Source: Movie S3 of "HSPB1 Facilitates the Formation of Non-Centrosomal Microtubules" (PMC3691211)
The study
The authors change the level of HSPB1 (HSP27) in cultured mammalian cells and ask whether this affects where microtubules form and how the microtubule network is arranged.

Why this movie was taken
It gives additional example cells at steady state, with no nocodazole treatment. CHO cells were transfected with EB1-GFP, which marks growing microtubule plus ends as moving comets, and filmed live at 37°C by spinning disk confocal microscopy. The two top rows are HSPB1− cells (naive CHO, low endogenous HSPB1); the two bottom rows are HSPB1+ cells (stably overexpressing HSPB1-V5). Grey scale is inverted, so EB1-GFP signal is dark. Left column: maximum intensity projection of z-stacks covering the centrosomal and Golgi region at each time point. Right column: the same cell as a cumulative maximum projection over elapsed time, so comet paths build up. Stacks were taken every 3 s; 21 frames. No clock or scale bar is visible.

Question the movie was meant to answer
Where in the cell do EB1-GFP tracks start, how are they arranged, and does this depend on HSPB1 level?

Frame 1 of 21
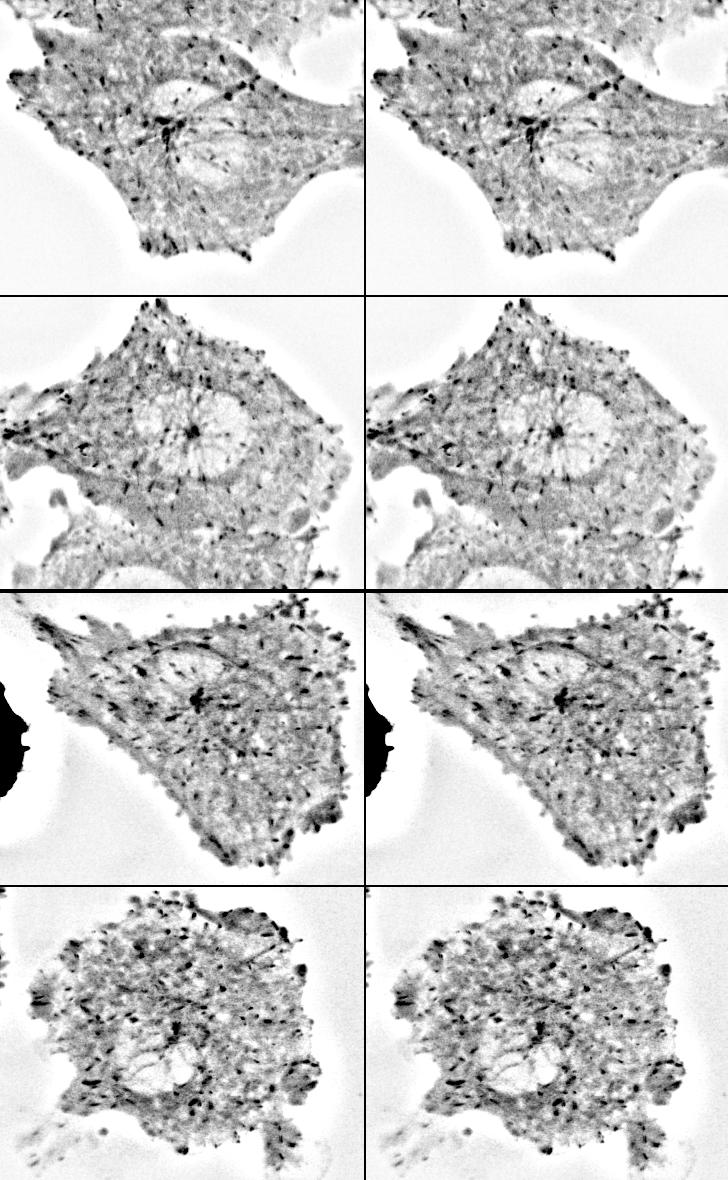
Each CHO cell is continuously rebuilding its microtubule network. EB1-GFP binds the GTP-rich cap of growing plus ends, so each short dark dash is one polymerizing microtubule; pausing or shrinking ends lose EB1 and go unseen. In mammalian cells generally, γ-tubulin complexes nucleate microtubules mainly at the centrosome, giving a radial array, and also at the Golgi, whose microtubules are predominantly tangential [PMC4113106]. The experiment asks whether HSPB1, an ATP-independent chaperone, shifts that balance.

All four cells are in interphase, with an intact nucleus that excludes EB1-GFP, and growing ends already fill the cytoplasm out to the margins, as expected at steady state. In both HSPB1− cells, comets fan out around one juxtanuclear focus, most clearly in the second cell, where the focus and its spokes overlie the nucleus; this is probably the centrosome. The upper HSPB1+ cell also has a focus beside its nucleus, together with many off-axis comets and a thin curved line of signal along the far nuclear edge. In the bottom HSPB1+ cell, many comets lie roughly parallel to one another across the cell and do not point at the focus. The Golgi is unlabelled, and a single time point shows neither where a microtubule started nor which way it grows. The cumulative panels, still identical to the live ones, must supply those paths.

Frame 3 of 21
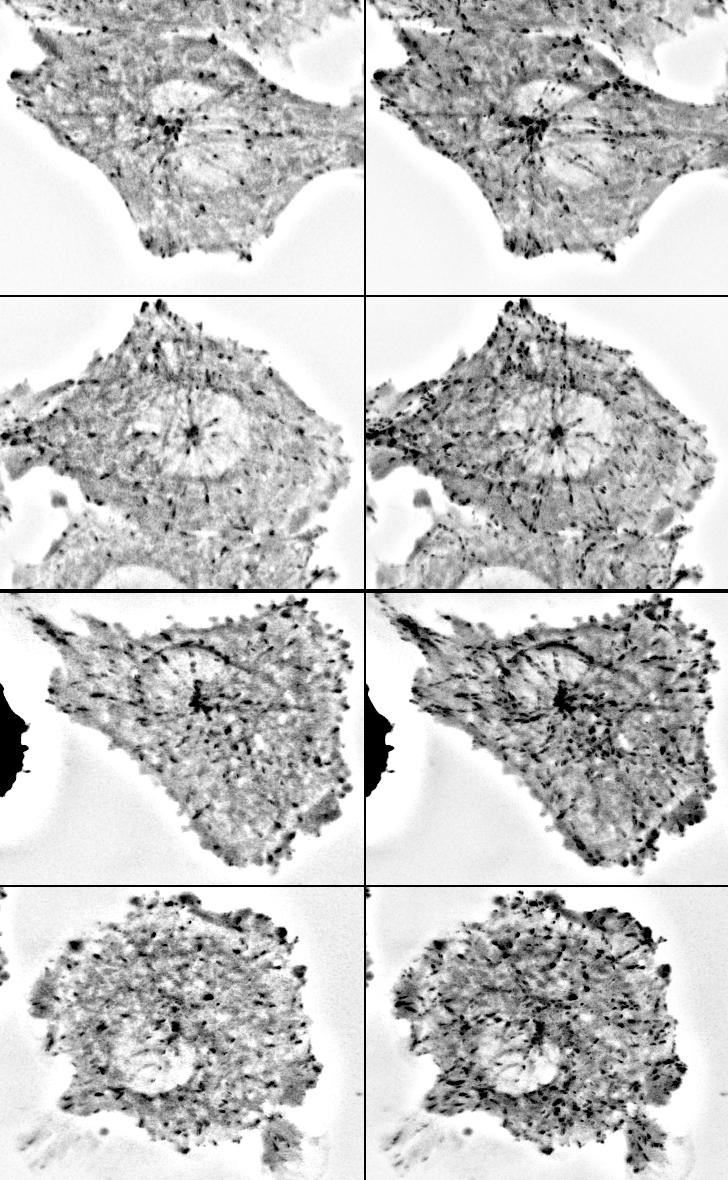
Microtubules in all four cells have grown for about 6 s. Each plus end advances while the lattice behind it hydrolyses GTP and loses EB1, so its comet moves on and the cumulative panels record successive positions as short beaded tracks. In both HSPB1− cells these tracks line up as spokes converging on the juxtanuclear focus, most clearly over the nucleus of the second cell. This strengthens the case that a centrosome organizes much of the array.

The upper HSPB1+ cell also has clear spokes crossing its nucleus. It adds a dense patch of comets on the far side of the focus from the nucleus, and a continuous curved line along the nuclear edge with comets on it, so growth is following that edge. The bottom cell's tracks still mostly run side by side across the cell, past the focus. Those off-axis ends could come from Golgi nucleation, or from centrosomal microtubules that were released or bent; three time points cannot separate these.

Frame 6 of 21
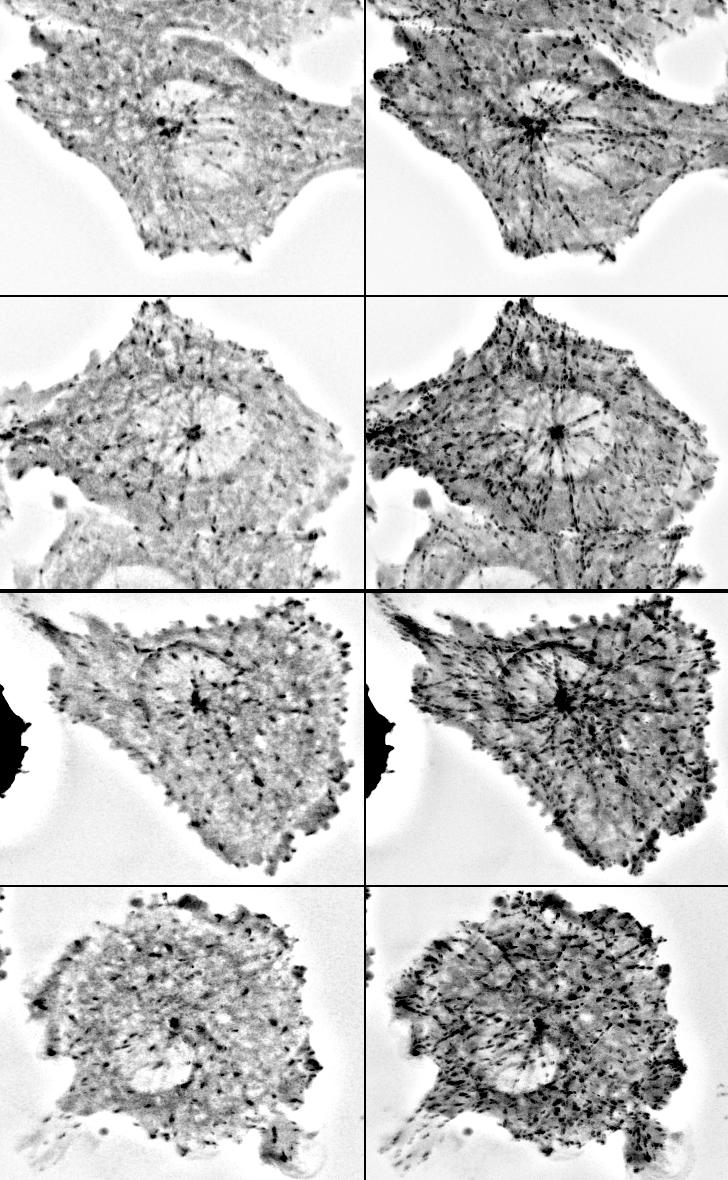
Microtubule growth is at steady state: over 9 more seconds the number of live EB1 comets stays similar in each cell, so plus ends that stop growing are apparently replaced by new or rescued ones. The cumulative panels darken because paths add up, not because polymer increases. In all four cells the juxtanuclear focus stays in place and remains dense as comets elsewhere move on. Continued nucleation at a centrosome would do this, and so would EB1 held there, since EB1 is also recruited to the centrosome, where it helps anchor microtubules [PMC4113106].

In the HSPB1− cells the tracks have lengthened into long, fairly straight spokes. The upper HSPB1+ cell also has spokes, but short tracks in many directions crowd the side of the focus away from the nucleus, and others follow the nuclear edge. That patch could be the Golgi area, though nothing marks it. In the bottom cell, tracks cross the nucleus and the cytoplasm along much the same axis, with others running obliquely out to the margin, so its array has order, but not a radial order set by the focus. Most off-axis tracks still lack a visible start.

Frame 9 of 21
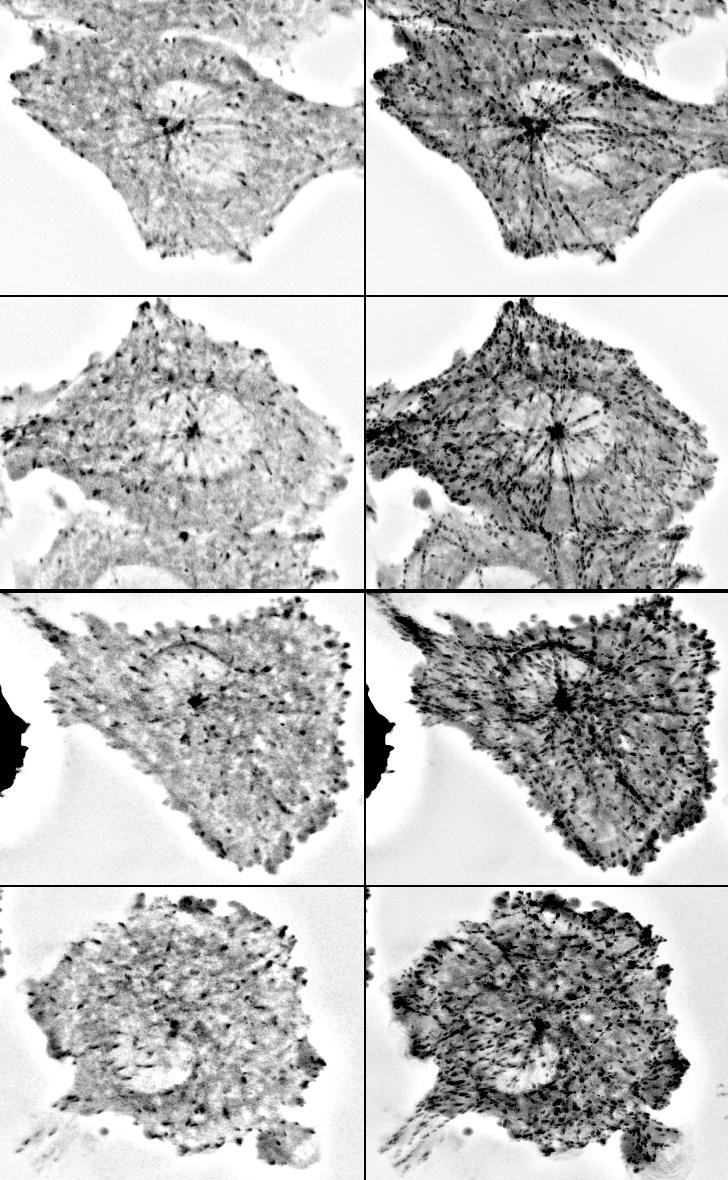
Plus ends keep elongating at a steady pace, and one comet now gives a direction. In the upper HSPB1+ cell, an unusually strong comet on the side of the focus away from the nucleus has advanced toward the margin at every time point since 15 s, leaving a straight track. At 21 s its signal separates into about three spots in a row on the same line. That favours several microtubules growing close together over one microtubule with a very large GTP cap. It was already well away from the focus when first followed, so its outward course doesn't tell us where it was nucleated.

The curved line along this cell's nuclear edge has stayed visible at every time point, with comets appearing on it, so several microtubules probably share that path, perhaps as a bundle. In the HSPB1− cells, new comets largely retrace or fill in the existing spokes around a stable focus. The bottom HSPB1+ cell still has comets passing its focus without pointing at it, but its cumulative panel is crowding, and overlap alone can make an array look disordered. The HSPB1 comparison therefore remains suggestive.

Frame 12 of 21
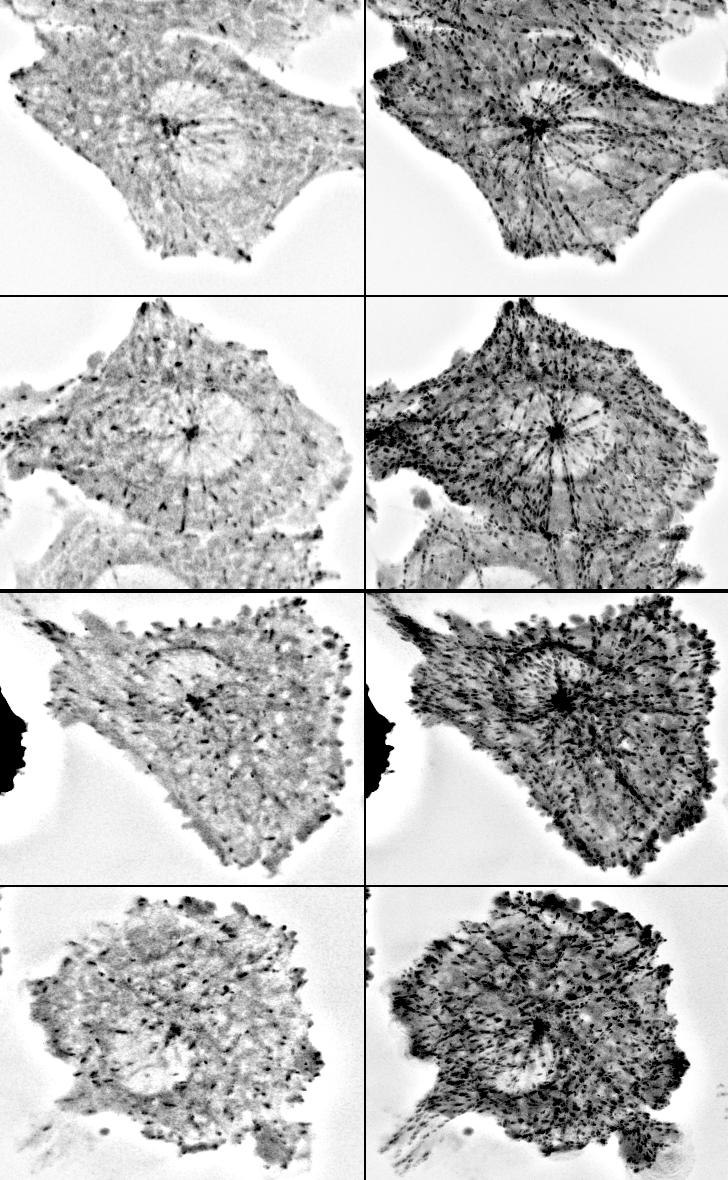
Individual plus ends switch in and out of growth while the array around them holds its layout. In the upper HSPB1+ cell, the strong comet followed earlier faded at about 27 s, and nothing distinct continues ahead of its last position, short of the margin. Those microtubules probably paused or began to shrink and lost their EB1 caps, though they may have left the imaged depth. Weaker signal reappears behind on the same line, so other microtubules may share the path.

In this cell, comets keep turning up in a loose cluster separate from the focus, on the side away from the nucleus, and by the end they point several ways. A non-centrosomal site such as the Golgi could supply them, but so could centrosomal microtubules passing through. Comets along the nuclear edge have thinned, yet a faint continuous line remains there. This suggests that the microtubules persist and carry weak EB1-GFP along their length while fewer ends grow on them.

In the second HSPB1− cell, strong, elongated EB1 signal now marks nearly the whole length of one spoke running from the nuclear edge toward the nearby margin; that spoke has been filling in since about 20 s. The bottom HSPB1+ cell's comets remain largely parallel to one another. Those that happen to line up with its focus are about as many as chance would give.

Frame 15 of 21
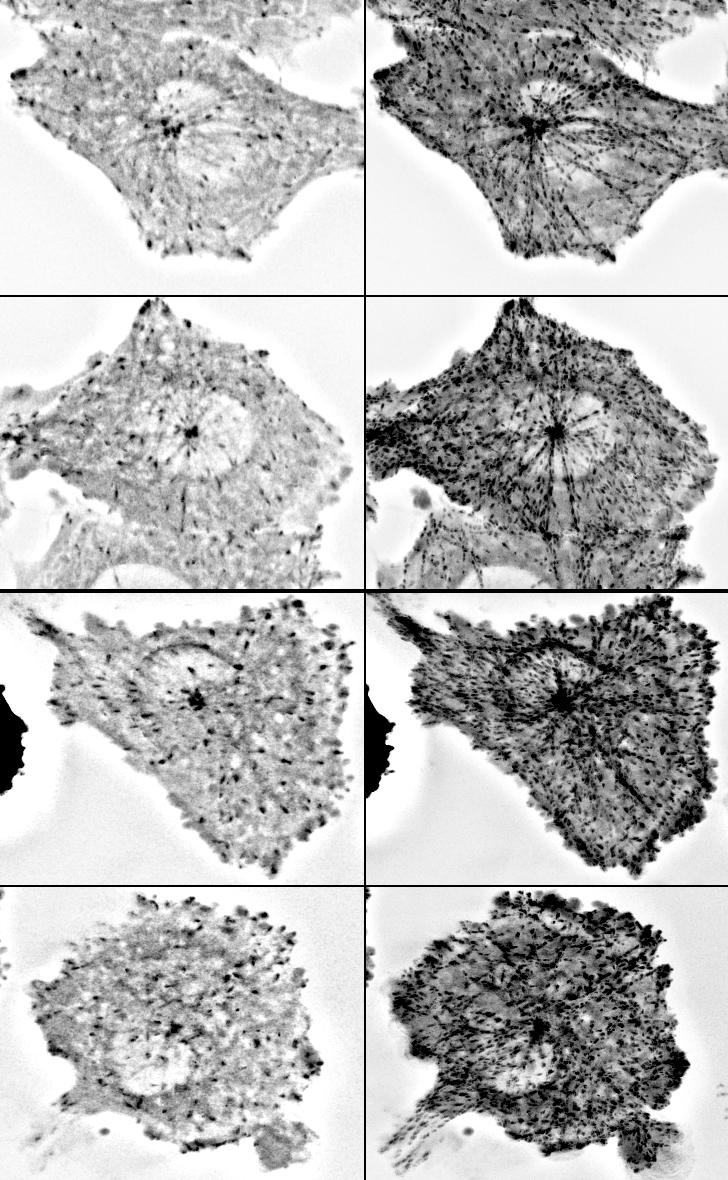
The centrosomal focus in the second HSPB1− cell keeps supplying young microtubules. Short, radially pointing comets now ring it closely, as expected if several plus ends have just started there. The spoke that held strong signal earlier has not cleared: a thin, elongated line still runs along it, with weaker beads on it. This fits repeated growth along a lasting microtubule or small bundle that carries some EB1-GFP along its lattice.

In the upper HSPB1+ cell, the line along the nuclear edge is still continuous, now with strong signal at one end. It never vanished while its comets were sparse, so stable microtubules following the nucleus, with occasional new growth on them, explain it better than a path that empties and refills. New nucleation and rescue of existing microtubules would look alike here. The side of the focus away from the nucleus is also still supplied, with several comets pointing roughly alike. A persistent local source, such as the Golgi, fits this, but so does a passing group of centrosomal microtubules.

The bottom HSPB1+ cell's focus varied in strength but stayed in place, while comets around it kept to their common axis and did not fan out from it. Its cumulative panel is now too crowded to reveal new track origins reliably.

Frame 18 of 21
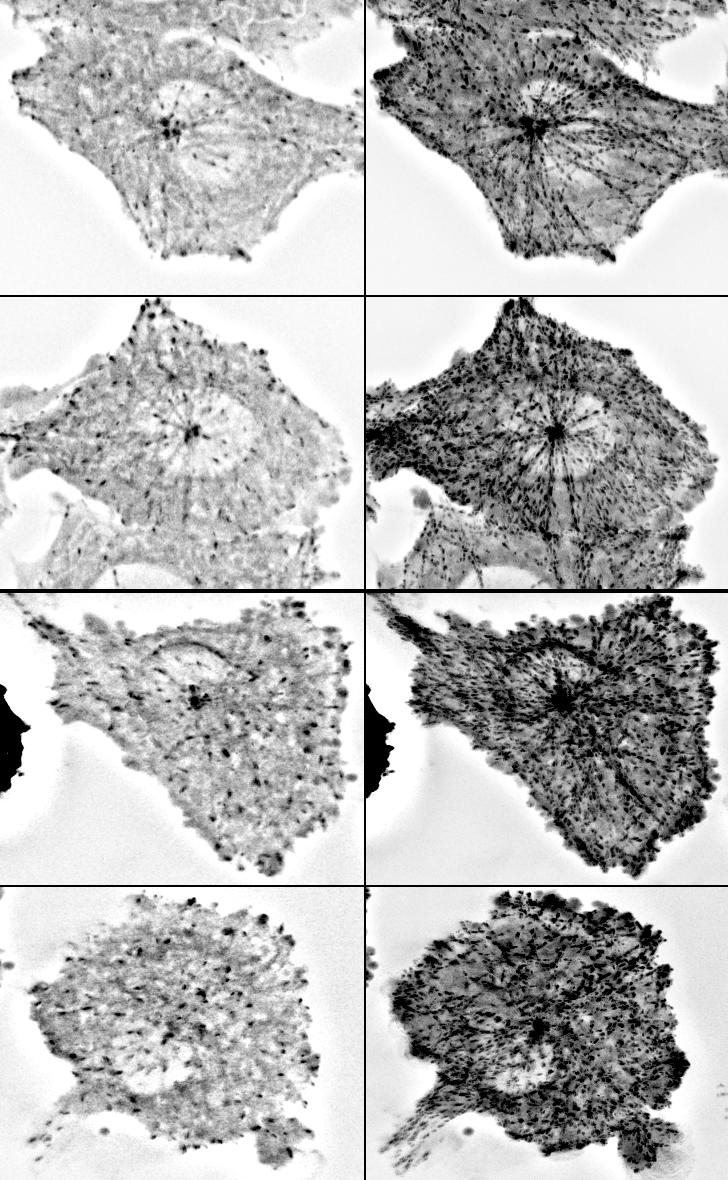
The centrosome-like foci combine a fixed core with growing ends that turn over around it. In the first HSPB1− cell, the focus is a group of dots, two of which have kept their places through most of the movie so far while comets leave around them. Dots that stay put for tens of seconds are not growing tips. They may be EB1 held at the centrosome, perhaps at separated centrioles, or sites where new ends start continually. The upper HSPB1+ cell's focus goes from compact to lobed, then to a dense core with a separate dot beside it. Its core stays strong, so this looks like comets rearranging and not a loss of nucleation. The bottom HSPB1+ cell's focus does weaken, loosening into a few scattered comets without clearly moving, so its centrosome probably contributes fewer growing ends just now.

In the upper HSPB1+ cell, the loose cluster away from the focus has thinned, with about 10 comets at a time against about 14 over the first 36 s, which weakens my case for a persistent local source there. The nuclear-edge line remains, with only small changes in strength. A faint curved line now runs obliquely past the focus, possibly weakly labelled lattice, but its origin is unseen.

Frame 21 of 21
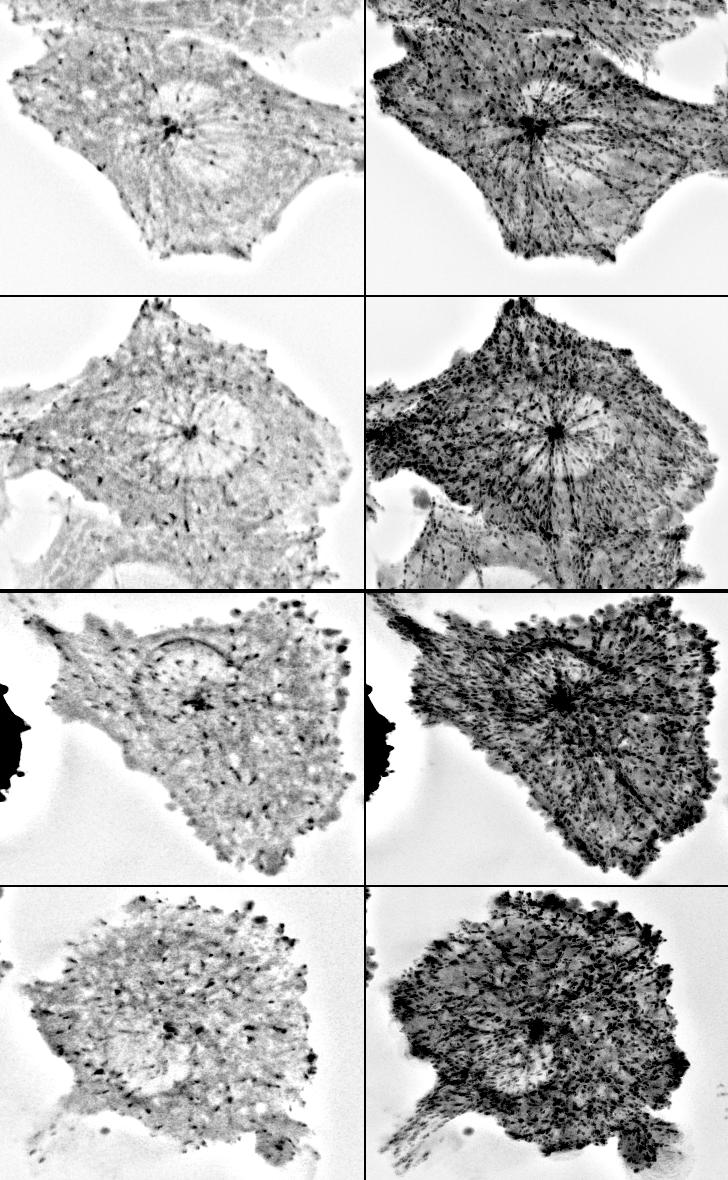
The microtubule arrays end the minute laid out as they began, although their growing ends have turned over repeatedly. The bottom HSPB1+ cell's focus regains a strong spot with several comets beside it, so the loosening I noted was a brief fluctuation and its centrosome is probably still active. The upper HSPB1+ cell's focus spreads sideways without weakening. Its nuclear-edge line is still continuous after 60 s, with a strong comet appearing at one end, fitting long-lived microtubules on which new growth occurs.

Over 60 s, the HSPB1− cells built mostly straight spokes from one focus: close to it, nearly four in five elongated comets pointed within 30° of radial, where chance gives one in three. The upper HSPB1+ cell was partly radial there (about two in three). The bottom HSPB1+ cell was no more radial than chance; about two-thirds of its comets instead lay near one axis across the cell, though slight directional blur may exaggerate that. This fits HSPB1 favouring non-centrosomal microtubules, perhaps Golgi-derived, without abolishing centrosomal nucleation, but cell shape could also align microtubules. With two cells per condition, an unmarked Golgi and few visible starts, the movie cannot prove it; regrowth after nocodazole washout would test the origins more directly.

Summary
In these interphase CHO cells, microtubules grow continuously around a centrosome-like focus and out toward the margin. EB1-GFP comets mark ends that are growing, so each comet is one growth episode. At 0 s comets already filled every cell. By 15 s (frame 6), the HSPB1− cells had drawn long, fairly straight spokes around one juxtanuclear focus. The upper HSPB1+ cell had spokes too, but also short tracks in many directions beyond the focus and a curved line along the nuclear edge. In the bottom HSPB1+ cell most comets ran roughly parallel across the cell and did not radiate from its focus.

Individual ends turned over within seconds while each layout held. A strong comet in the upper HSPB1+ cell advanced toward the margin from 15 to 24 s, split into several aligned spots on the way, and faded by about 27 s (frame 10), probably through pausing or catastrophe. Three of the four foci kept a fixed core throughout, so they are not made only of passing ends. The bottom HSPB1+ focus weakened at about 45–57 s and recovered by 60 s; the upper one changed shape but not strength. Darkening of the cumulative panels records accumulated paths, not added polymer.

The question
The movie answers partly. Close to the focus, nearly four in five elongated comets in the HSPB1− cells point within 30° of radial (chance is one in three), as expected for a centrosomal array (frame 6; young comets ring the second cell's focus at frame 15). The figure is about two in three in the upper HSPB1+ cell and no better than chance in the bottom one. Arrangement therefore appears to differ with HSPB1 level, in the direction expected if HSPB1 favours non-centrosomal microtubules. The difference is not uniform: in the study's companion steady-state movie (S2), comets close to the focus are as radial in the HSPB1+ cell as in the HSPB1− cells. Where the extra tracks start is not resolved here: the Golgi is unmarked, few starts are visible, and released or bent centrosomal microtubules would look similar. The study's nocodazole-washout movie (S1) speaks more directly to starts. During early regrowth, 12–18 tracks at a time are marked in its HSPB1+ cell against 2–4 in its HSPB1− cell, though that is one cell each.

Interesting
1. In the upper HSPB1+ cell, EB1-GFP marks a continuous arc along the nuclear edge in all 21 frames, with comets appearing on it and thinning (frames 10–13). The HSPB1+ cell of Movie S2 has a still heavier arc. This could be a stable perinuclear bundle lightly labelled along its lattice, or microtubules simply deflected by the nucleus. I am confident it persists, but not of its cause. Tubulin co-imaging with nuclear-envelope and Golgi markers would help.

2. In the second HSPB1− cell, one spoke running from the nuclear edge toward the nearby margin fills in from about 20 s, is strongest at frame 12, and then stays marked to the end as a thin line with beads on it. Microtubules may grow along older ones, a single one may be rescued repeatedly, or a small bundle may hold EB1-GFP on its lattice. I am confident the line persists, less so that it is reused by new growth. Faster two-colour imaging of tubulin and EB1 could separate these.

3. Both HSPB1+ cells have about twice as many small, rounded protrusions per length of margin as the HSPB1− cells, and the same contrast appears in Movie S2. HSP27 is known from other work to affect actin polymerization [PMC1087488], so altered cortical actin or blebbing is possible, but cell health, spreading or clonal differences could explain it. I am fairly confident of the difference, but not that HSPB1 causes it. Actin and membrane imaging in several clones, with HSPB1 knockdown, would test it.

